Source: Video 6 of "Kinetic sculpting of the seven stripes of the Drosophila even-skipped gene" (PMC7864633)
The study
The authors film transcription of eve in single nuclei of living Drosophila melanogaster embryos during nuclear cycle 14 (nc14), the hour before gastrulation, to ask how bursts of transcription build the gene's striped pattern along the head-to-tail axis.

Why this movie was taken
It is one of 11 data movies. Embryos carry one paternal copy of an eve BAC whose coding region is replaced by MS2 stem loops and the yellow gene; no mutation or drug treatment. Red is histone-RFP (nuclei/chromatin). Green is MCP-GFP, which binds MS2 RNA; a bright green spot marks nascent transcripts at the transgene. Single panel: maximum projection of a 21-plane confocal stack, 63x, one stack every 16.8 s. The field (about 203 x 51 µm, long side along the anterior-posterior axis) covers the region of stripes 4-7 according to the paper's table. Which end is anterior is not labelled. The printed clock runs from nc14 min 0.00 to 50.46; the table lists 58.6 min for the full dataset. Scale bar 10 µm.

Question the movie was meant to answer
Where and when is eve transcribed in this part of the embryo during nc14, and how does activity in individual nuclei change over time?

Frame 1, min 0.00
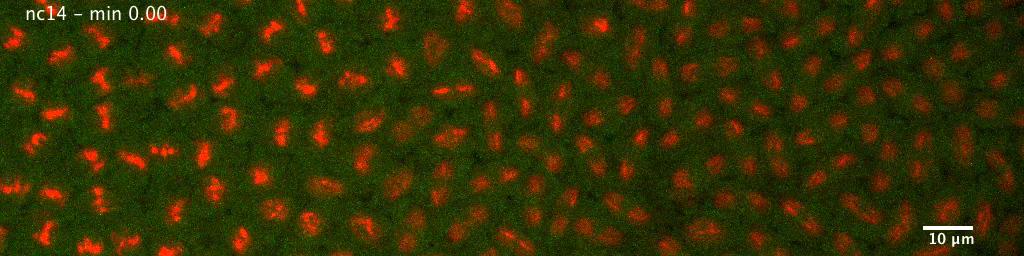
The embryo is a syncytium: nuclei share one cytoplasm beneath the surface and divide almost in step, without complete cell membranes between them until cellularization during nc14. Each nucleus reads local concentrations of transcription factors, notably the gap repressors Hunchback, Krüppel, Knirps and Giant. Separate eve enhancers interpret these inputs and drive the gene in bursts, as groups of polymerases load onto it. Here the single transgene copy makes RNA carrying MS2 loops; bound MCP-GFP should appear as one spot per active nucleus, its brightness tracking nascent RNA. The experiment asks which nuclei burst, when, and how stripes 4-7 emerge from that.

Now the nuclei are finishing the thirteenth division as a mitotic wave crosses the field. At one end, sparse, compact histone-RFP bars are probably metaphase plates seen edge-on; toward the opposite end, chromatin is dimmer and more closely packed, and some of it still forms elongated pairs of parting daughter sets. Those nuclei are therefore probably in late anaphase or early telophase, about a minute ahead. The clock's zero covers nuclei of slightly different ages. No clear transcription spot is visible, and MCP-GFP is diffuse. This fits mitosis, which is known to halt transcription and clear nascent transcripts, so eve probably has to restart in each daughter nucleus.

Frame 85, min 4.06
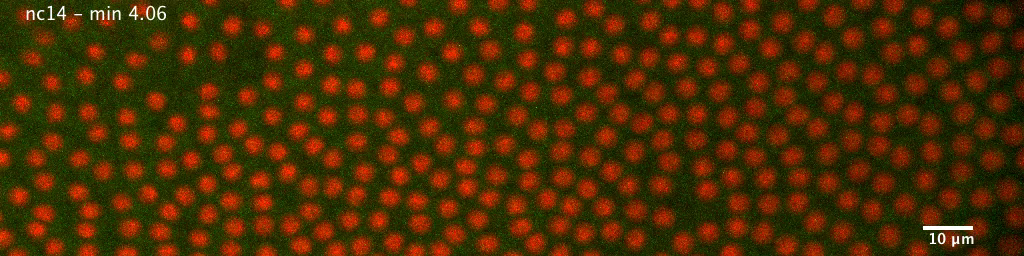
The nuclei complete division and enter nc14 interphase, with the end that began in metaphase finishing last. There, sister chromatids separate within about a minute, pass through compact telophase masses and become round nuclei by 4.06 min. These remain smaller than nuclei at the opposite end, preserving a short developmental lag; that leading end had already compacted its chromatin into telophase masses by about 1.7 min. In other work, such mitotic waves follow spreading Cdk1 activity.

The rounding and enlargement of histone-RFP fit nuclear envelope reassembly, protein import and chromatin decondensation. Daughters also spread into a more even array, probably positioned by centrosomal microtubules and actin, although a sparse patch remains near the lagging end.

No convincing MCP-GFP spots accompany these nuclei yet. Restored nuclear structure thus precedes detectable eve output; transcription factors must probably re-enter and polymerases load enough MS2 RNA to exceed background.

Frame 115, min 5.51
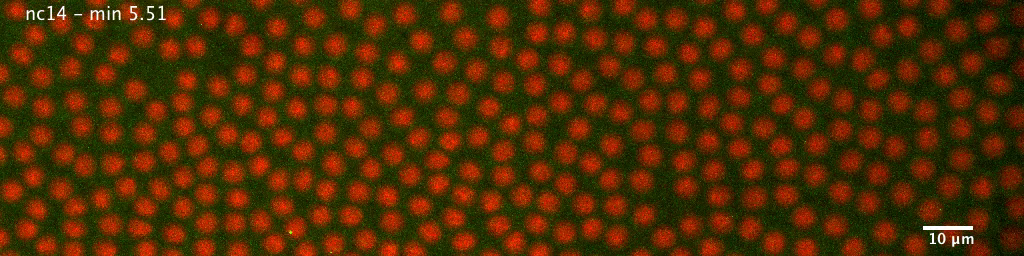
The first nuclei now restart eve transcription: near the lower edge, toward the end that divided last, two MCP-GFP spots appear beside or within separate nuclei by about 5.2 min and persist to 5.51 min. This persistence supports nascent MS2 RNA rather than noise. Because a spot needs several polymerases carrying transcribed loops, loading probably began shortly before detection. The older nuclei at the opposite end have no clear spots, so time since division alone does not set the order of activation. Local regulator levels and chance promoter firing could both contribute; two nuclei do not yet define a stripe.

Meanwhile, histone-RFP nuclei at the lagging end widen by roughly a tenth (about 3.0 to 3.4 µm at half-maximum), consistent with continued protein import and chromatin decondensation, and their size lag shrinks from about 0.4 to 0.1 µm. The nuclei also drift together at about 3–5 µm/min, first mostly toward this end and then turning sideways, probably carried by post-mitotic cytoplasmic and cortical flow. The nearby sparse patch narrows only slightly.

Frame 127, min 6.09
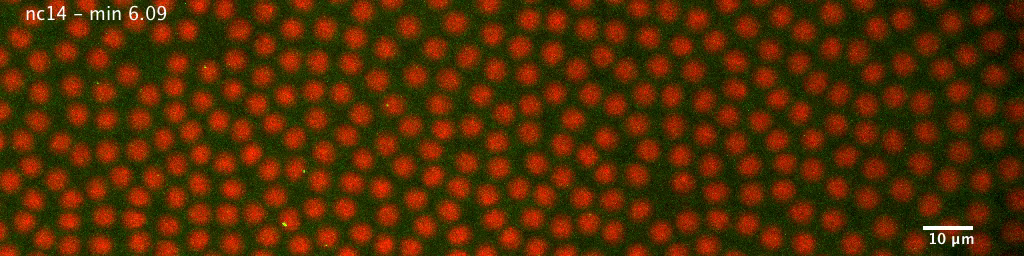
More eve transgenes appear to switch on in the half of the field that divided last. The first bright MCP-GFP spot near the lower edge strengthens while moving with its nucleus, as expected if polymerases load faster than finished transcripts leave. A fainter spot near the sparse patch appears at 5.80 min and persists. By 6.09 min, three more mark the edges of separate nuclei, but each needs another time point to confirm it.

These candidates span about 55 µm, with silent nuclei between them. That looks less like one narrow stripe than scattered onset within a broad competent region; early eve expression is known to be broad before it refines. Neighbours probably cross the promoter-firing and detection thresholds at different moments. The opposite half still lacks persistent spots, strengthening the case for regional regulation over nuclear age alone.

Nuclei keep drifting, faster in the lagging half and now largely sideways, probably carried by residual post-mitotic flow.

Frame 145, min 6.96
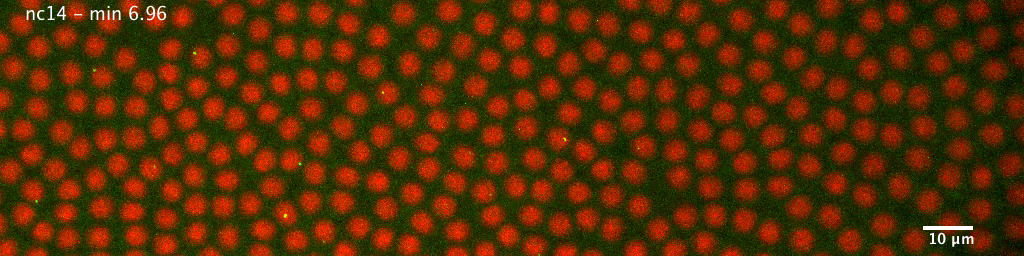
More nuclei now sustain eve transcription. The three candidate MCP-GFP spots from the last note travel with their nuclei through every time point to 6.96 min, so they mark active transgenes. The faint spot that appeared near the sparse patch at 5.80 min keeps strengthening to 6.96 min, as expected if polymerases load faster than finished transcripts leave.

Activation has also crossed the middle of the field. One nucleus there gains a faint spot at 6.67 min that is stronger at 6.96 min, and another carries a weaker spot at both times. Persistent spots, now about ten, span about 110 µm, which weakens the earlier case for restriction to the later-dividing half and favours broad, scattered onset before stripes refine. Only the far part of the opposite half lacks lasting spots. Most nuclei are still silent, so promoter firing probably varies by chance between neighbours with similar regulator inputs.

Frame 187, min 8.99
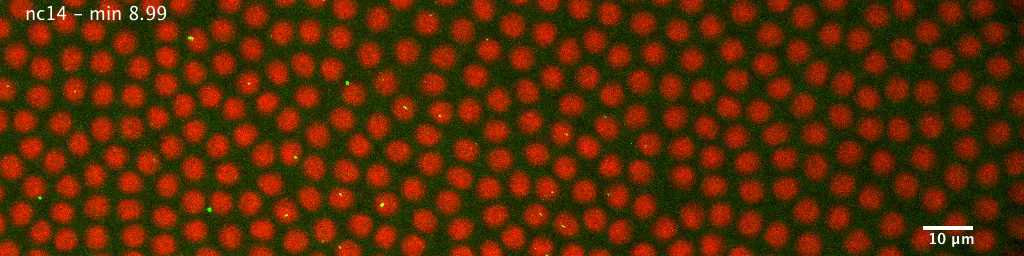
Eve transcription spreads by recruiting more nuclei: from about ten at 6.96 min, the number with visible MCP-GFP spots rises to nearly thirty by 8.99 min. Most recruits lie in the half that divided last or near mid-field. Two start by 7.54 min and keep their spots; another goes from barely detectable at 8.12 min to clear at 8.70 and 8.99 min, so its polymerases reached a visible load in about half a minute. Three more near mid-field still need confirmation.

Already active nuclei do not simply climb together. Several hold their spots, while one about a third of the way across fades after 8.12 min, probably because loading slowed as finished transcripts left, although focus could contribute. Asynchronous promoter firing fits this better than one shared switch.

The far third of the early-dividing half remains almost silent, so regional regulation still seems likely, but silent neighbours separate the active nuclei and no stripe is resolved. Post-mitotic drift has slowed markedly, to about 1 µm/min or less in most places.

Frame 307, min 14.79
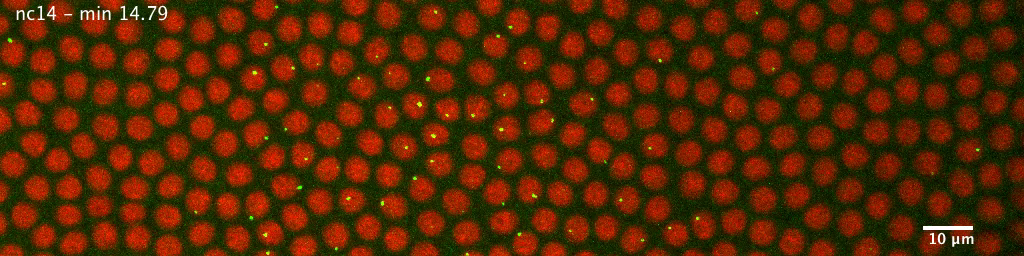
Eve transcription becomes more common and more concentrated in a broad mid-field domain: visible MCP-GFP spots roughly double, to about 60, with about three-quarters of them within 65 µm along the anterior-posterior axis. Toward the end that divided last, early spots mostly disappear, leaving a nearly silent zone with a few active nuclei at its outer edge. The opposite third gains only isolated spots. Regional regulators may be restricting firing, but no separate stripes have emerged.

Individual promoters turn over within this rise. Two neighbouring nuclei lose their spots between 8.99 and 9.86 min, while another near them stays active throughout. One that starts by 10.73 min holds its spot to 13.63 min, then fades by 14.79 min. As it fades, another goes from barely detectable to among the brightest locally in 1.2 min, as expected if polymerases load in a rapid burst. The domain therefore probably grows because more promoters enter bursts and remain active longer, though focus could explain some brief losses.

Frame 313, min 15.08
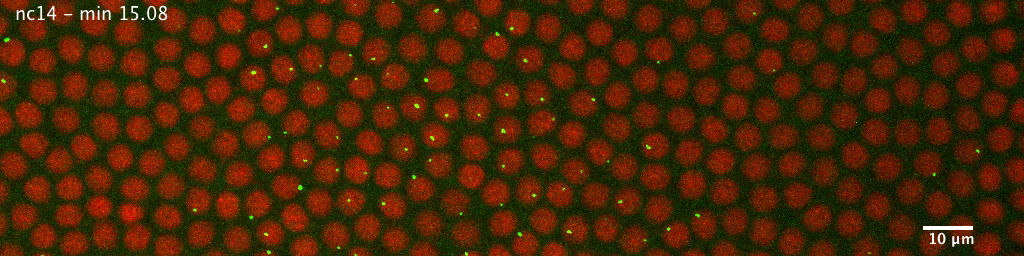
The transgene starts a burst in one nucleus far toward the outer edge of the early-dividing half. Its MCP-GFP spot, barely above background at 14.79 min, is clear by 15.08 min, while a neighbour about 10 µm away keeps its spot. Within one stack interval (17 s), a polymerase should transcribe well under 1 kb at commonly measured speeds (about 1.7 kb/min for a hunchback reporter [PMC8162642]), so several polymerases had probably already initiated and were copying the MS2 loops together. Histone-RFP dims across the whole field in this interval, probably a change in acquisition or focus, but nearby spots do not brighten in step, so that is a weaker explanation.

This second active nucleus suggests eve activity is beginning beyond the sparsely active zone on that side, perhaps the start of an outer stripe, but two nuclei cannot establish that.

The mid-field domain keeps its position and most of its spots. On its flank facing that end, one nucleus brightens while another dims by about a third, so promoters still fire asynchronously there. A single interval cannot separate that dimming from noise.

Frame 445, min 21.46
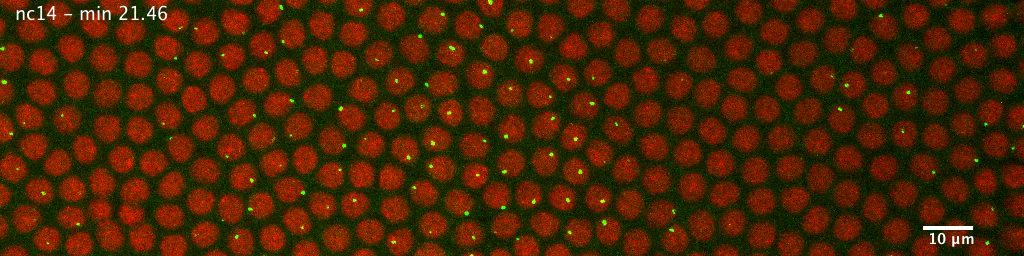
Eve transcription now builds in two regions flanking the mid-field domain. At the outer edge of the early-dividing half, recruits accumulate from about 17 min, taking visibly active nuclei from three or four to about 18 by 21.46 min. This supports the outer stripe suggested earlier, since an almost silent zone about 20 µm wide separates it from mid-field. Fewer MCP-GFP spots, about ten and mostly weaker, also build near the late-dividing end, beyond a silent zone of similar width. Regional activators and gap repressors probably set these territories, but the broad mid-field domain has not clearly split.

On that domain's late-dividing flank, single promoters switch repeatedly. One nucleus loses its bright spot by 18.27 min, regains it by 20.30 min and is bright again at 21.46 min, indicating a pause rather than permanent shutdown. Its neighbour runs a burst of about four minutes, starting near 17.11 min and almost spent by 21.46 min; another adjacent nucleus goes silent by 18.27 min and stays so. Such close neighbours probably share similar inputs, so chance promoter switching likely contributes to their timing.

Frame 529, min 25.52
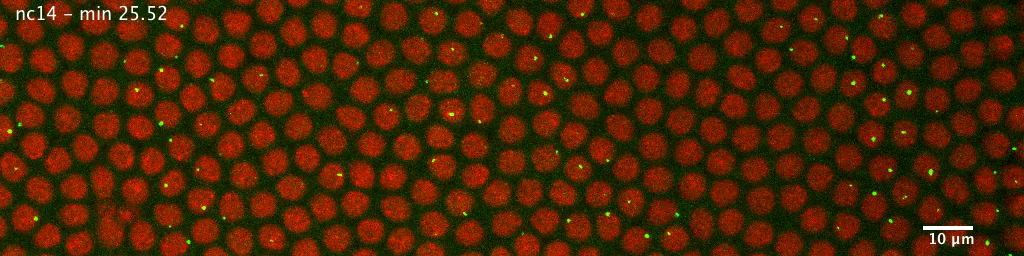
The eve domains separate further as some promoters fall silent while others start. On the mid-field domain's late-dividing flank, most MCP-GFP spots fade from nuclei active at 21.46 min, opening a mostly silent gap about 30 µm wide. The rest of that domain also thins and dims. Bright new spots elsewhere argue against bleaching, so repressors are probably shutting down initiation and finished transcripts are leaving.

Beyond this gap, a cluster of nuclei turns on toward the late-dividing end. One weak spot strengthens to bright by 23.49 min and stays bright; at least four neighbours join between about 22.6 and 24.1 min and remain active, while one nearby spot barely changes. Such grouped, sustained onset suggests a shared regulatory change, with chance setting each start. Just outside the cluster, two unusually small, silent nuclei begin to lose their rounded outlines from about 24 min, probably as damaged nuclei break down.

At the early-dividing end, visibly active nuclei rise from about 18 to about 25. Three territories are now distinguishable, but the middle one has not clearly resolved into separate stripes.

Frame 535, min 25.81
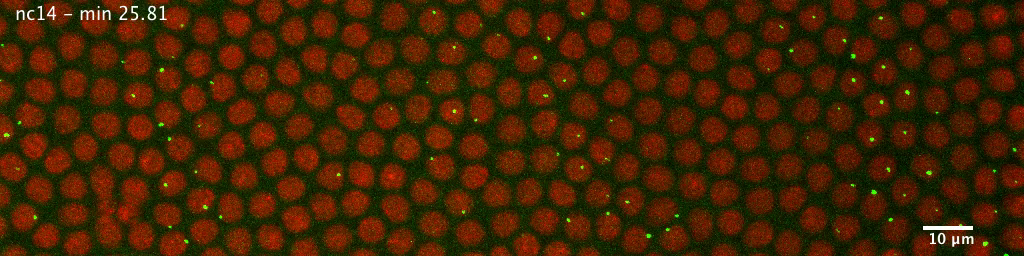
The three eve territories keep their positions, with little change over one stack interval (17 s). Nearly all MCP-GFP spots at 25.52 min are still present at 25.81 min, and a few weak mid-field ones differ no more than expected from noise. In the late-dividing cluster, six neighbouring nuclei all keep their spots. This persistence fits continued polymerase loading, but finished transcripts take minutes to clear, so a promoter that had just stopped would still look active.

The transgene itself moves in one of these nuclei: its spot shifts about 1 µm while the nucleus barely moves, probably through chromatin motion or slight nuclear rotation. Another spot becomes elongated, perhaps from movement between z-planes or partly resolved sister chromatids.

Beside this cluster, the two small nuclei that were still rounded at 21.46 min are now blurred, irregular histone-RFP overlapping their healthy neighbours; one has faded and the other keeps a condensed core. They are probably damaged nuclei leaving the cortex, as in known nuclear fallout, but sinking itself is not visible here. No spot marks that chromatin.

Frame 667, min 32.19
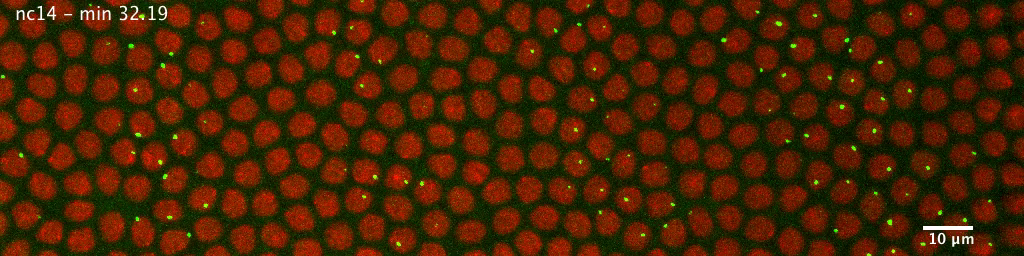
Eve activity now resolves into four territories, consistent with stripes 4-7. A fourth, narrow file emerges inside the gap described earlier: isolated MCP-GFP spots are joined mainly between 29.87 and 32.19 min, including three adjacent nuclei by 31.03 min. Meanwhile, nuclei between this file and mid-field mostly fall silent, and mid-field narrows to a slanted stripe. The earlier gap was therefore not lasting repression; local activation probably overcomes or replaces it, as gap repressors silence the flanks. The early-dividing territory gains several active nuclei on its inner side.

The stripe nearest the late-dividing end recruits about half a dozen nuclei on its outer side, so its active band widens toward that end; one of them loses a bright spot near 27.5 min and restarts by 28.7 min. Farther out, at the edge of the field, two promoters pause rather than shut down. Both lose their spots by 27.84 min; one restarts by 29.00 min, the other only by about 31 min. Two bright spots above them do not return, so nuclei outside the stripe are mostly falling silent.

The blurred histone-RFP shrinks and is almost gone by 31.03 min while adjacent nuclei remain, strengthening the case for damaged chromatin sinking from the cortex.

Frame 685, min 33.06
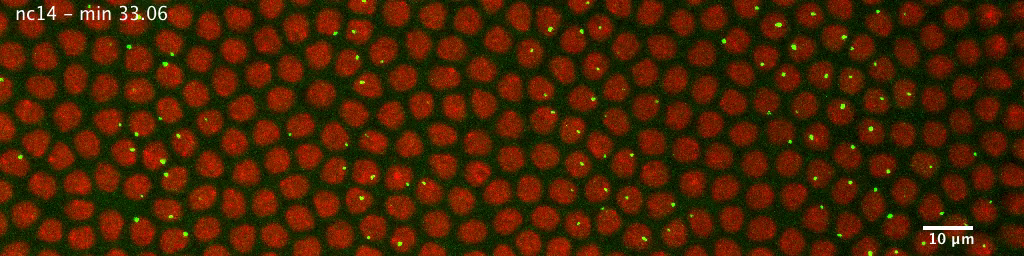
The four stripe-like eve territories hold their positions over this 52 s, while single promoters inside them keep turning over. In the stripe nearest the late-dividing end, one upper nucleus and one on the inner side lose bright MCP-GFP spots stepwise, to about a third of their earlier signal by 33.06 min. Initiation had probably stopped earlier, with polymerases now running off. A nucleus on the same stripe's outer side goes steadily from barely detectable to clear, so its gene is gaining nascent RNA. Farther out, one weak spot disappears while a bright one nearby persists. The stripe's outer side is therefore still recruiting while nuclei beyond it turn over.

The narrow file and mid-field stripe still recruit. Lower in the file, one faint spot strengthens and another appears by 32.48 min and persists. On the mid-field stripe's side facing the file, two neighbouring nuclei are both clearly active by 32.77 min and remain so. Their near-simultaneous onset could reflect shared inputs, but two nuclei could also coincide by chance.

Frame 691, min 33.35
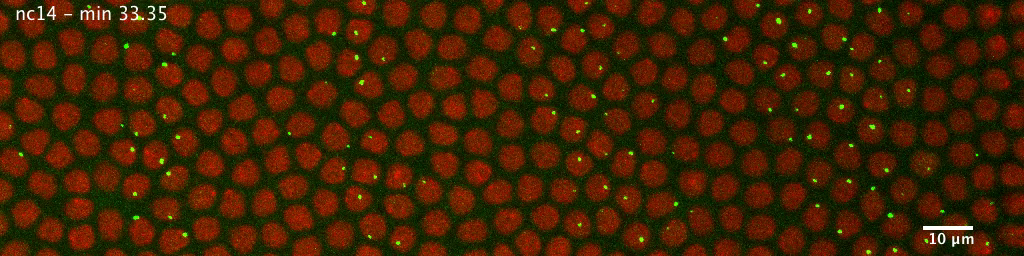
Eve transcription holds its four stripe-like territories over this single stack interval (17 s). Most active nuclei keep their MCP-GFP spots, and no territory visibly gains or loses ground.

The clearest differences lie at the outer edge of the early-dividing territory. There, the brightest transgenes keep their nascent RNA load, while nuclei on the outermost side dim modestly and another near the lower edge falls almost to background. Polymerases take minutes to cross the reporter, so a promoter that had only just stopped should lose only a small part of its signal in 17 s. The lower nucleus was already fading over the preceding stacks, so initiation had probably stopped minutes earlier and the last transcripts are now leaving; the outermost losses are small enough to be noise. Neighbouring nuclei hold their spots, so this is not evidence that the stripe's outer boundary is moving inward.

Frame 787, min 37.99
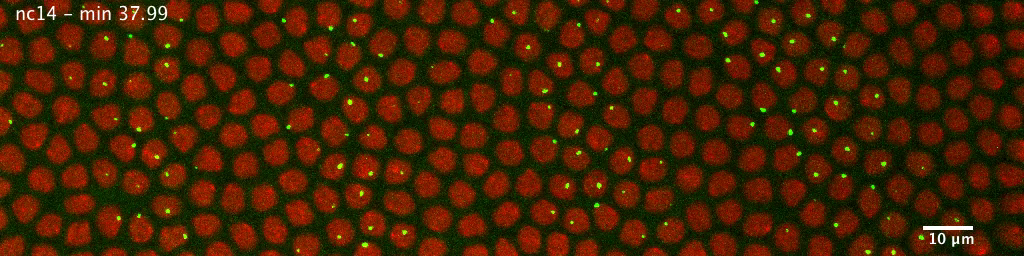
The four eve territories strengthen by recruiting nuclei mainly on the sides facing the late-dividing end. In the narrow file, one nucleus on that flank goes from a faint MCP-GFP spot at 33.35 min to a clear one by 33.93 min. A neighbour starts by 36.25 min and stays active, while a transgene deeper in the file brightens through 37.99 min. Another nearby spot dims, so promoters remain asynchronous.

The stripe nearest the late-dividing end gains several outer nuclei and spreads farther toward that end. Mid-field adds nuclei facing the file, but on its opposite flank some promoters start as others stop. The early-dividing territory recruits on its inner side, while spots along and beyond its outer edge fade. Over several minutes, these losses make slight retreat there more plausible than the last interval alone did.

Nuclei move little along the axis (under 1 µm), so the boundaries change through promoters switching on and off. Shifting gap-repressor boundaries could produce this bias; posterior eve stripes are known to shift anteriorly, but this field's orientation is unlabelled and the changes are still small.

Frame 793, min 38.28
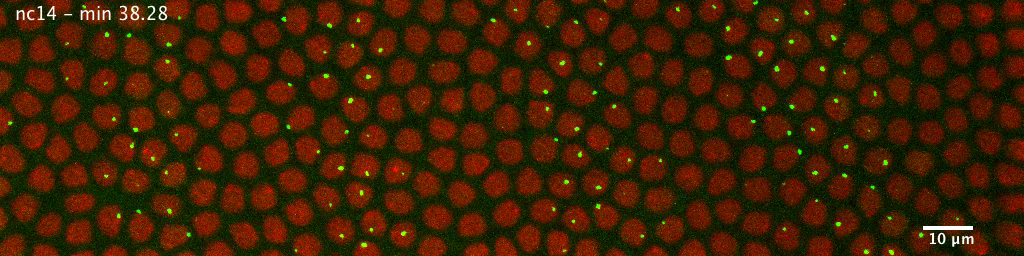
Eve transcription keeps its four stripe-like territories over this single stack interval (17 s), with nearly all active nuclei still carrying MCP-GFP spots and no boundary visibly moving.

Within the stripe nearest the late-dividing end, promoters still differ from their neighbours. A nucleus on the side facing the narrow file strengthens from a faint spot to a clear one, and one on the outer side brightens modestly, as expected if polymerases that had already initiated are adding MS2 loops. Between them, another transgene stays barely detectable, while one outer neighbour's spot becomes smaller and irregular. One interval cannot separate such small changes from noise, and gains on both flanks add no support for a directional shift.

The gene also moves: one weak spot shifts about 1 µm inward from its nucleus's edge, and others become elongated or lobed. Chromatin motion or nuclear rotation probably contributes; partly resolved sister chromatids could also give lobed spots.

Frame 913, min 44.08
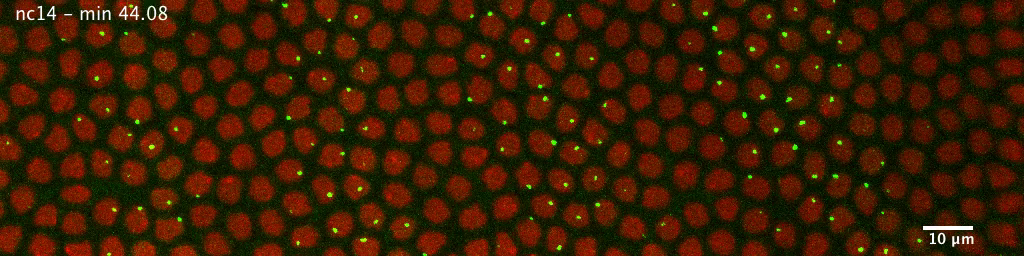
The posterior eve pattern now shifts toward the late-dividing end as nuclei change state. The mid-field stripe and the early-dividing territory each gain several active nuclei on the side facing that end, while MCP-GFP spots disappear from their opposite flanks. The stripe nearest the late-dividing end also loses upper nuclei on its inner side. Nuclei drift only about 1 µm, whereas active edges move by roughly a nuclear row. Shifting gap-repressor boundaries probably drive this. Gap domains and the pair-rule stripes below them are known to move anteriorly during nc14 [PMC5633203], so the late-dividing end is probably anterior.

Bursting continues beneath this bias. On that stripe's outer flank, a silent nucleus shows a faint spot at 40.02 min and stays clearly active from 41.18 min. A nearby promoter fades out by 40.02 min, restarts by 41.18 min and is bright by 44.08 min. Just inside, another completes a burst of about five minutes: bright by 40.02 min, fading by 42.92 min, then gone. Regulators therefore probably bias which promoters burst, without synchronizing them.

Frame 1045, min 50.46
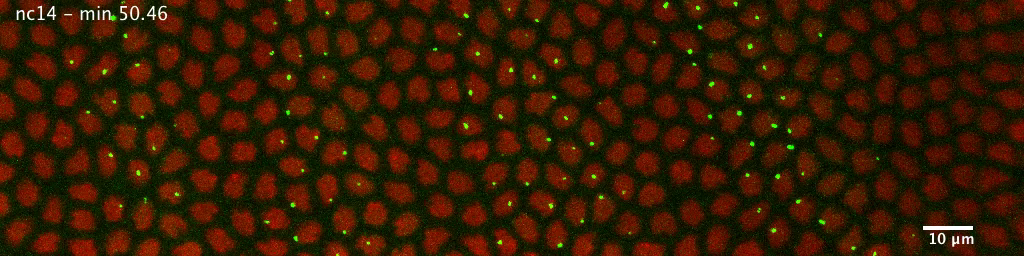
The four eve stripes sharpen as their early-dividing flanks fall silent faster than new nuclei join on the other side. The narrow file loses most MCP-GFP spots on that flank and gains a few opposite; mid-field also recruits nuclei facing the late-dividing end. The early-dividing stripe retreats most visibly at its outer edge, although histone-RFP also dims and blurs there, so tissue curvature or depth may hide some spots. Elsewhere nuclei move only about 1–2 µm. This continued bias supports an anterior shift, probably through changing repressor boundaries.

In the stripe nearest the late-dividing end, neighbouring promoters still behave differently. An outer nucleus loses its spot by 46.11 min and stays silent; another remains active to 48.14 min, then nearly disappears by 49.30 min. Between them, one dims by 47.27 min but rebounds by 49.30 min, as expected if initiation slowed and resumed. Sharp stripes therefore arise from nuclei that remain individually bursty, with position probably biasing how often and how long each promoter fires.

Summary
Nuclei read shared regulators but fire eve in separate bursts, and position biases how often each promoter is active. Nuclei complete mitosis and round up by 4.06 min. MCP-GFP spots appear from about 5.2 min, scattered over about 110 µm by 6.96 min, then concentrate in a broad mid-field domain by 14.79 min, when about 60 nuclei are active. Flanking territories build from about 17 min, and four stripe-like territories are present by 32.19 min. They then recruit and shift, and thin on their trailing flanks after about 44 min, while promoters inside them keep pausing and restarting.

The stripes shift toward the end still in metaphase at 0.00, the late-dividing end. The paper's own stripe colouring of this dataset puts stripe 4 at that end, followed by 5, 6 and 7, so it is anterior and the earlier-dividing end is posterior. That agrees with the known anterior movement of gap and pair-rule domains in nc14 [PMC5633203] and with mitotic waves that start at the poles [PMC3616919]. Stripe 5 resolves last.

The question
The movie answers where and when clearly, and single-nucleus dynamics partly. Eve starts as scattered firing (6.96 min), occupies three territories at 25.52 min and four by 32.19 min (clear at 33.35), and forms sharper, displaced stripes at 50.46 min. Individual nuclei start, brighten, fade and sometimes restart, best seen at 18–21, 28–31 and 40–49 min. Stripes therefore form by recruiting and silencing nuclei that remain bursty. Burst frequency, size and duration need quantified traces, because nascent RNA persists for minutes after initiation stops and the brightest spots are clipped in this display. Repressors are inferred, and the last 8 min of the dataset are absent.

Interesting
1. The pattern moves across nearly stationary nuclei. Between 33.35 and 50.46 min the centre of stripe 5 moves about 11 µm anteriorly and that of stripe 4 about 6 µm, while nuclei there show almost no net movement along the axis; stripes 6 and 7 also shift, by roughly 13–15 µm, while their nuclei move about 1 and 3 µm the same way. Moving repressor boundaries could explain this. I am confident of the shift, less of its cause. Test: track nuclei while imaging Krüppel, Knirps or Giant, and repeat in gap-gene mutants.

2. The younger half fires first. Early spots favour the half that divided last, which is also the anterior half, so regulator inputs may outweigh a nuclear-age difference of only about a minute. Confidence is moderate, as few nuclei are involved and age and position are confounded. Test: align onset to each nucleus's own anaphase across embryos, alongside a uniformly active MS2 reporter.

3. A region falls mostly silent, then reactivates as stripe 5. The gap opens by 25.52 min and a file emerges inside it by 32.19 min. Of 16 nuclei active in the file at 33.35 min, 11 had fired between 13 and 22 min and were then silent at 25.5–28.5 min, so the same nuclei restart. This could reflect a handover from early regulation to a stripe-specific enhancer. The sequence is clear; the handover is a guess. Test: delete the stripe 5 enhancer from the BAC and follow the same region.

